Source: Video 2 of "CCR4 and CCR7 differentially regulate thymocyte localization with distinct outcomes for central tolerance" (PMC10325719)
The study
The authors ask how chemokine receptors relate to where developing T cells (thymocytes) are located in the thymus after positive selection. They add fluorescently labelled thymocytes to live mouse thymic slices and image them by two-photon microscopy.

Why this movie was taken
It belongs to a synchronized positive selection time course. The added thymocytes come from OT-II+ Rag2−/− MHCII−/− mice, so they have not been positively selected before being placed on the slice, which has MHC-II and can select them. This slice was imaged 12 h after they were added. Red: added thymocytes, labelled with CellTracker Red CMTPX. Green: the pCX-EGFP slice, which expresses EGFP ubiquitously. Cortex and medulla were told apart by stromal cell morphology and EGFP intensity; they are labelled, and outlines mark the medullary region. Single panel; each frame is a maximum intensity projection through 40 µm, taken every 15 s for about 15 min. Printed clock 0:00:00 to 0:15:29. Scale bar 50 µm.

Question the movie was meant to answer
At this time after addition, where are the labelled thymocytes relative to the cortex and medulla, and how do they move?

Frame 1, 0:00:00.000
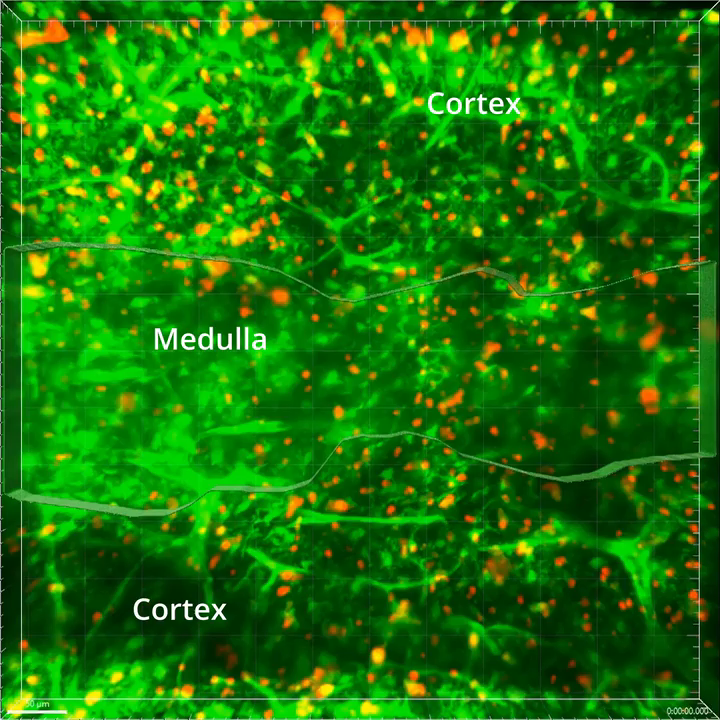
The thymic slice is a living scaffold in which pre-selection, MHC class II-restricted OT-II thymocytes, marked with CMTPX, meet MHC-II for the first time. In the thymus, cortical epithelial cells present self-peptide-MHC to immature thymocytes; weak TCR signals rescue these cells and alter their chemokine receptors. From other work, CCR4 and later CCR7 help draw selected cells toward the medulla (PMC6053179), where epithelial and dendritic cells test them for self-reactivity. The experiment asks how far that relocation has gone 12 h after the cells met the slice, and how they crawl.

At this moment the thymocytes already occupy both compartments. They are densest in the upper cortex, crowding among its branched, EGFP-bright stromal processes at roughly 1.5 times the medullary density per projected area, while the lower cortex holds them no more densely than the medulla does. Within the medulla they are sparse among the broad, diffuse EGFP-expressing stroma at one end and nearly twice as dense through the narrower middle and beyond. That pattern would fit substantial but incomplete medullary entry, though one frame cannot separate directed migration from uneven initial seeding. The larger CMTPX bodies could be clusters or phagocytes that ate labelled cells. Overlap with EGFP does not prove contact, because 40 µm of depth is collapsed.

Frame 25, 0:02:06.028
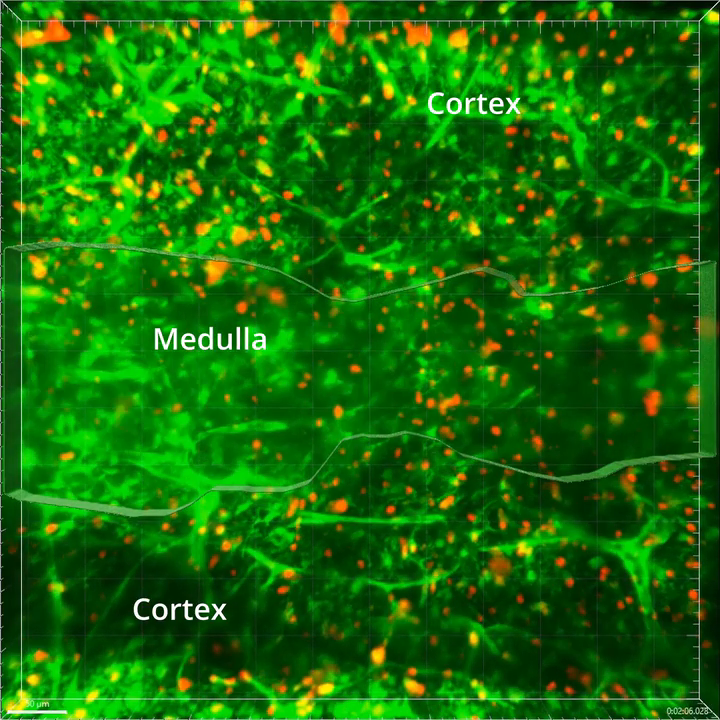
A minority of the thymocytes are crawling, each on its own, through a stroma that stays in place. Of the cells that can be followed for a minute, about one in four in the medulla moves more than 3 µm, against about one in six in the upper cortex and fewer than one in ten in the lower cortex; the rest barely move. This mix probably reflects actin-driven scanning with pauses, perhaps at antigen-presenting cells, though the movie does not report TCR signalling and some still cells could be damaged. Even the faster cells cover only about 5 to 8 µm in a minute, slow beside the 12 to 16 µm/min reported elsewhere for positively selected thymocytes (PMC4528182). No coordinated stream crosses the corticomedullary border. Some apparent arrivals and losses could be movement in depth, since EGFP also dims.

The large CMTPX bodies mostly hold their places. The one on the upper border looks drawn out into the medulla at about a minute, but the tip is made of thymocytes that lay beside it from the start: two small cells separate by about two minutes and the body looks compact again. A round body just inside the medulla meanwhile loses brightness and becomes diffuse, as a deepening or dispersing cell might.

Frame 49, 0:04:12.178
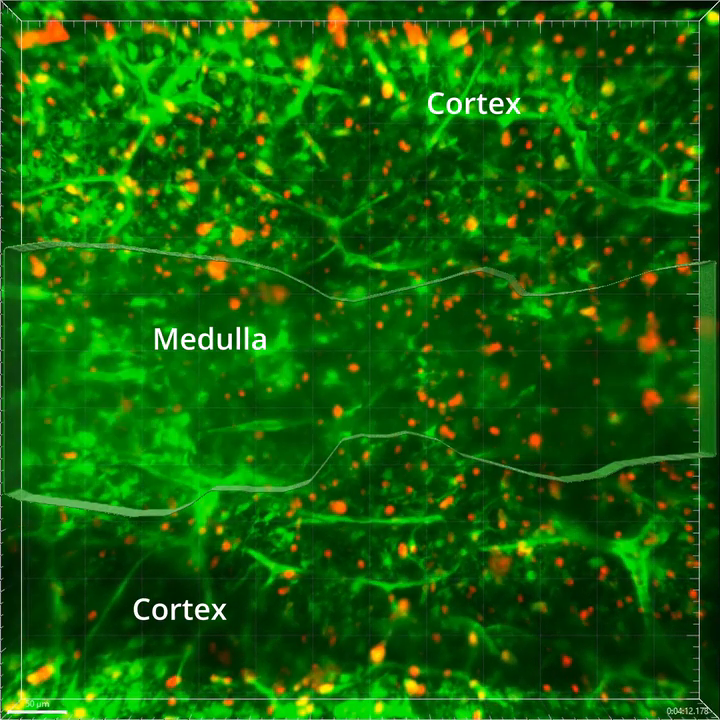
The thymocytes keep crawling individually, and one of them goes the opposite way to the expected route. Beside an EGFP-bright stromal cell on the upper border, a thymocyte that had been inside the medulla crosses the outlined border between about two and three minutes and by 4:12 lies several micrometres into the cortex. The border is therefore not a one-way gate at this scale, although a single cell in projection says nothing about the net flow. About a quarter of medullary thymocytes still move more than 3 µm in a minute, so the medulla remains the livelier compartment. In its EGFP-rich end, a cell near the lower border creeps about one cell diameter and fades, probably moving in depth. Farther along that border an irregular bright body, present throughout, draws in to a compact shape without travelling. These unsynchronised moves fit local scanning with pauses. The stationary cells could be engaged with antigen-presenting cells, but could also be trapped or dying.

The large CMTPX body on the upper border stays anchored and compact. A dimmer one just inside the medulla repeatedly changes outline without travelling, as a macrophage or dendritic cell sampling its surroundings might, though overlapping thymocytes remain possible. EGFP haze thins around upper cortical branches that keep their places, so some of the thinning of thymocytes is probably lost detection.

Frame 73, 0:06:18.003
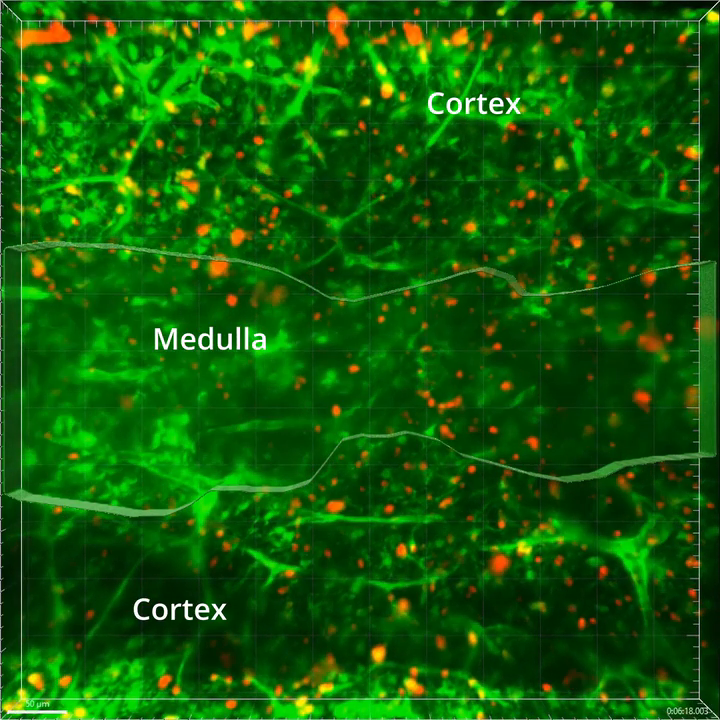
The thymocytes are losing motility. Among cells that can be followed for a minute, the share moving more than 3 µm falls over this interval from about a quarter to about one in seven in the medulla, and from about 15 to 11% in the upper cortex. In the lower cortex it was low already. Slowing in both compartments together suggests a change in the slice or its imaging, such as falling oxygen or light damage, more than a medulla-specific stop signal; stable contact with antigen-presenting cells could still hold individual cells. In the central medulla a short arc of neighbours near the lower border, assembled by about 4 minutes, now keeps its places. Without a calcium, TCR or viability reporter these causes cannot be separated. No group crosses the border.

The large CMTPX bodies are not all inert. One in the medulla, at the end away from the broad EGFP-rich stroma, becomes compact and bright and then shifts by about half its width, while its neighbour becomes more diffuse. Another in the lower cortex, about 20 µm across and held beneath a stromal branch, brightens in place while the branch and cells around it hardly change. A local rearrangement of dye inside one large cell, as in a phagocyte moving its cargo, fits that better than a focal shift, though a thymocyte cluster remains possible.

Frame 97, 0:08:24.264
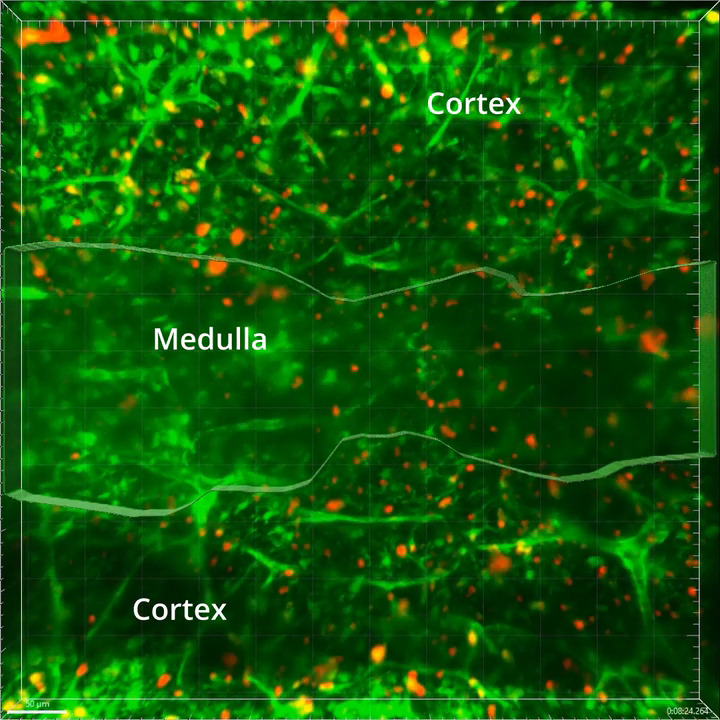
Most thymocytes have now come nearly to a standstill in both compartments. Only about 6 to 7% of those that can be followed for a minute still move more than 3 µm, in cortex and medulla alike, so the livelier motion of medullary cells has gone. In the cortex just above the upper border a cluster of four or five cells keeps almost the same arrangement, and in the central medulla the arc near the lower border and a bright cell beside it hold their places. Such a shared stop is hard to explain by each cell meeting its own ligand; slice deterioration, light damage or a changed imaged depth are simpler, but none is reported here.

The main event is in the medulla, at its EGFP-poor end. The large body that had become compact comes apart within about 15 s into three rounded parts, which dim over the next minute or so and leave one small round remnant at the old site by 8:24. That could be an apoptotic or phagocytic body fragmenting, or a tight cluster of thymocytes dispersing in depth; no death or phagocyte marker decides. Its neighbour regains brightness. A medullary cell just inside the upper border creeps less than its own diameter while shrinking and dimming. Medullary thymocytes and EGFP both look fainter, so lost detection, rather than exit from the medulla, may explain their apparent thinning.

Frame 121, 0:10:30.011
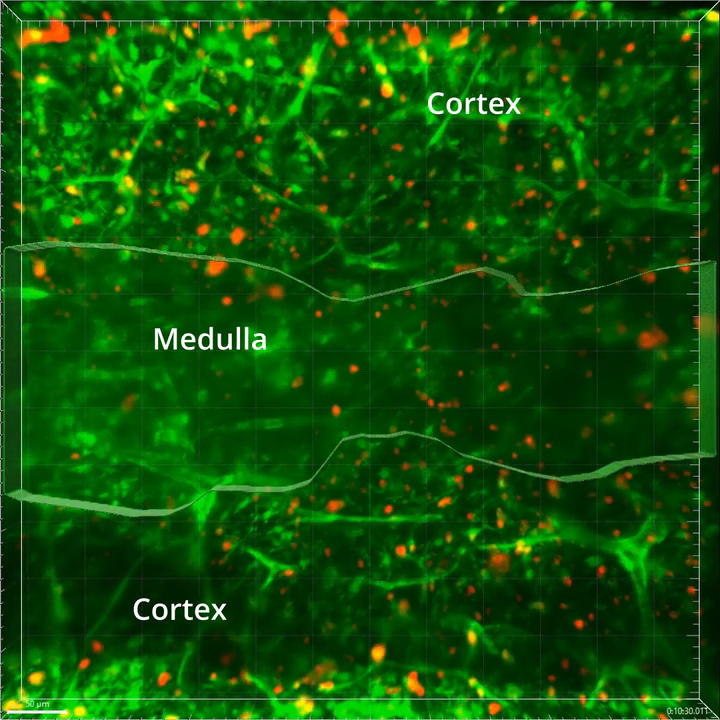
The thymocytes stay almost still, with about 4% of cortical and 7% of medullary cells moving more than 3 µm in a minute. In the central medulla several single cells have held within about 3 µm since the recording began, so these are not brief scanning pauses. Cortical cells hold just as long and in larger numbers, which argues against a purely medullary cause. In the EGFP-rich end of the medulla a small cell appears briefly beside a stromal branch and is lost again, probably passing through the imaged depth. Few cells are seen there now. EGFP and CMTPX signals keep dimming, more in the medulla than in the lower cortex, so the falling number of visible medullary cells is not evidence that they left.

The dim body just inside the upper border spreads sideways, draws in, then becomes lobed again without leaving, while its large neighbour on the border stays anchored. Local membrane activity fits a dye-laden macrophage or dendritic cell, although overlapping thymocytes could mimic it. The large lower-cortex body again changes which part of it is bright without moving, while the stromal branch above it keeps its shape, so dye shifting inside one large cell remains the better guess.

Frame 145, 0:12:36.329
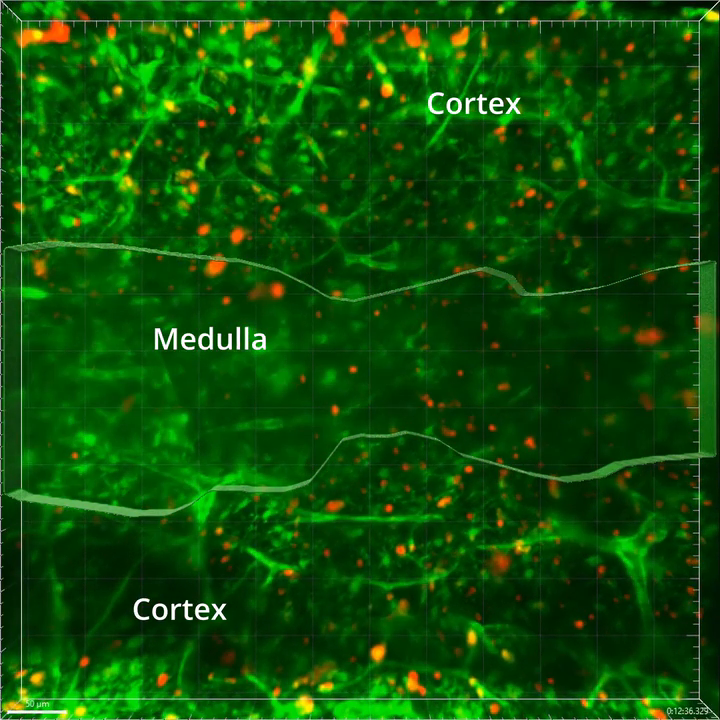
The thymocytes remain nearly stationary in both compartments, and still no net flow into the medulla is visible. About 5% of medullary cells move more than 3 µm in a minute. The members of the central medullary arc keep their positions to within about 2 µm and simply grow fainter, so the group is not dispersing. Several single cells there have now held for the whole recording so far. The near-universal stop means that a long stay in one place no longer singles out cells engaged with an antigen-presenting cell; damage or a failing slice would look the same. A small cell brightens briefly between the arc and the upper border, but nothing shows where it came from.

The dim body just inside the upper border is the liveliest thing in the field. It puts out a forked process, thickens into two lobes, then resolves into a bright round part with a fainter portion beside it. Because most thymocytes have stopped, this activity makes a resident macrophage or dendritic cell remodelling around dye-filled cargo somewhat more likely, but a bright thymocyte moving against a dimmer cell would also fit, and the projection cannot show engulfment. Its large neighbour on the border stays anchored.

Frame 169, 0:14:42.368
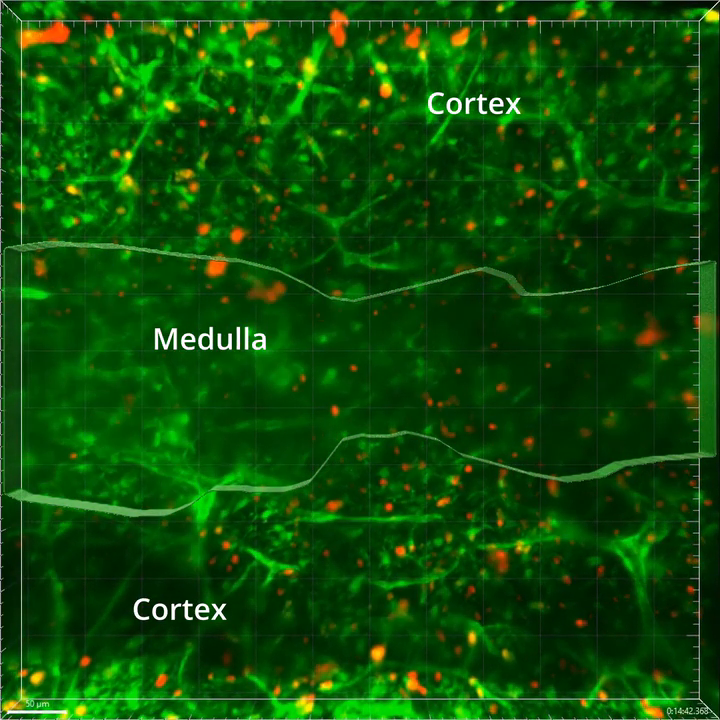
The thymocytes end nearly fifteen minutes of imaging almost motionless. Only about 4 to 5% of those that can be followed move more than 3 µm in a minute, and several in the central medulla, like larger numbers in both cortical areas, sit within a few micrometres of where they began. One small cell becomes visible beside a held cell in the central medulla and is gone about half a minute later, so an occasional cell still passes. The visible medullary population is now sparse, but EGFP in the medulla has also faded by nearly half since the start. The medulla's apparent emptiness therefore cannot be read as exit. A directional bias cannot be judged from cells that have stopped.

The dim body just inside the upper border keeps its bright round part until about 14 minutes, then becomes a diffuse, lobed patch, while its anchored neighbour stays bright. The change is thus particular to that body; a phagocyte redistributing its dye or a thymocyte leaving in depth would fit. At the far, EGFP-poor end of the medulla, another large body changes from an oblong to a pointed, branching outline without travelling, again suggesting local membrane activity.

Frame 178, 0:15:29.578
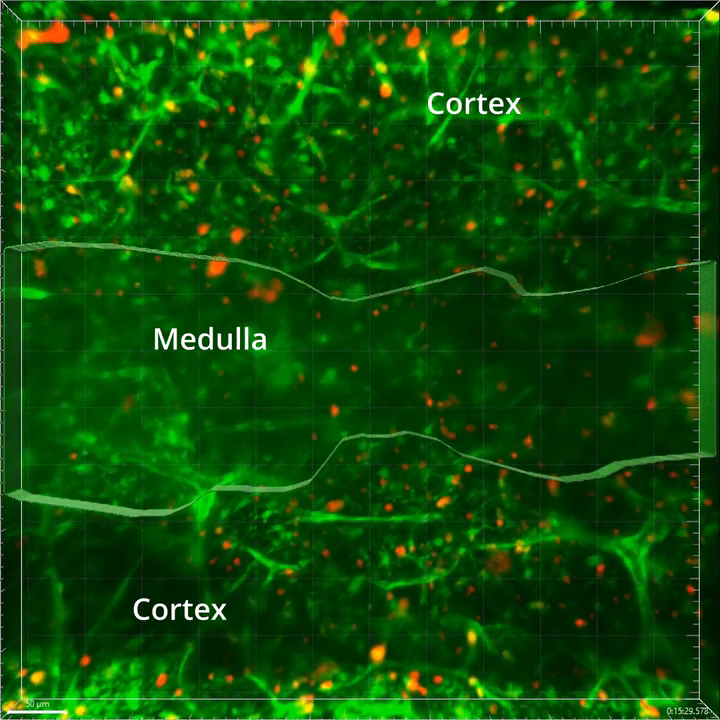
The thymocytes close the recording nearly stationary, still in both compartments and without a visible net flow between them. Over these last 47 seconds several central medullary cells hold places they have kept for about 15 minutes, and many cortical cells have done the same. They are now visibly denser in the cortex than in the medulla, but detection has been failing faster in the medulla, so this contrast exaggerates the one at the start. A few faint small cells become visible elsewhere in the medulla, including just inside the upper border, but nothing shows where they came from. At 12 h this is best read as substantial medullary occupancy with motility that ran down during imaging. A chemokine-guided bias could not show itself in cells that have stopped.

The dim body just inside the border shows a bright round part at one time point and is diffuse again by the next, about 15 s later, while its neighbour stays bright. That is fast for a phagocyte redistributing dye, so a small depth shift or a passing thymocyte is at least as likely here.

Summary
The EGFP-expressing slice supplies the stroma and MHC-II that OT-II thymocytes need for positive selection. In the thymus, weak TCR signals on cortical epithelium rescue thymocytes and alter their chemokine receptors; from other work, CCR4 and later CCR7 promote medullary entry (PMC6053179). Selection itself is not reported here.

At 0:00 thymocytes are densest in the upper cortex, but the medulla holds them as densely as the lower cortex, mainly away from its broad EGFP-rich end. Up to 4:12 a minority crawl individually, about a quarter of medullary cells moving more than 3 µm in a minute, and one thymocyte crosses from medulla to cortex. Between 4:12 and 8:24 this motility collapses in both compartments, to about 6 to 7%. It stays there or lower to 15:29.

Far fewer thymocytes are visible by the end, with the largest loss in the medulla, where EGFP also fades by nearly half. The stroma does not shift sideways. Bleaching, a depth change or slice deterioration could contribute, so this is not good evidence for exit or death.

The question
Partly. At 12 h the thymocytes occupy both compartments, with medullary density about 0.8 of that in the cortex at 0:00; later frames underestimate it. In the study's OT-II movie at 1.5 h, a different slice with only about 35 visible cells, that ratio is about 0.3, which would fit medullary accumulation in between but rests on one slice each. Motion is slow, short-range and uncoordinated, and best read before 4:12. I could not follow a convincing cortex-to-medulla crossing, and cells near the borders show no consistent heading into the medulla. The movie does not show how cells got there or whether chemokines guided them. That needs three-dimensional tracks, replicate slices, a non-selecting MHC-II-deficient slice and receptor-deficient thymocytes. Seeding could also contribute.

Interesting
1. Motility runs down during the recording. Cells that were moving slow in place far more often than still cells start, whereas in the 1.5 h movie motility and brightness hold steady. I am confident of the slowing, unsure of its cause. Elsewhere, added agonist peptide arrested specific thymocytes within minutes while bystanders kept moving (PMC3660248); unlabelled-specificity bystander cells, a calcium reporter and a viability dye would separate arrest by antigen from slice failure. Cells that stay put for all 15 minutes occur in cortex and medulla, so they are not a medullary speciality.

2. Large CMTPX bodies. The one on the upper border persists throughout; one in the lower cortex, about 20 µm across, shifts its bright part in place; one in the medulla comes apart into three rounded pieces just after 6:18 and fades. Phagocytes carrying thymocyte dye, or clusters, could do this; confidence is low. Macrophage labelling, single optical planes and an apoptosis reporter would tell.

3. Uneven medullary occupancy. The EGFP-rich end starts with about half the density of the rest. Local chemokine or stromal niches could explain this, as could seeding or poor detection in depth. I am fairly sure of the pattern, not the cause. Staining for CCR4 and CCR7 ligands, with inert beads or chemokine-blind cells as a control, would help.

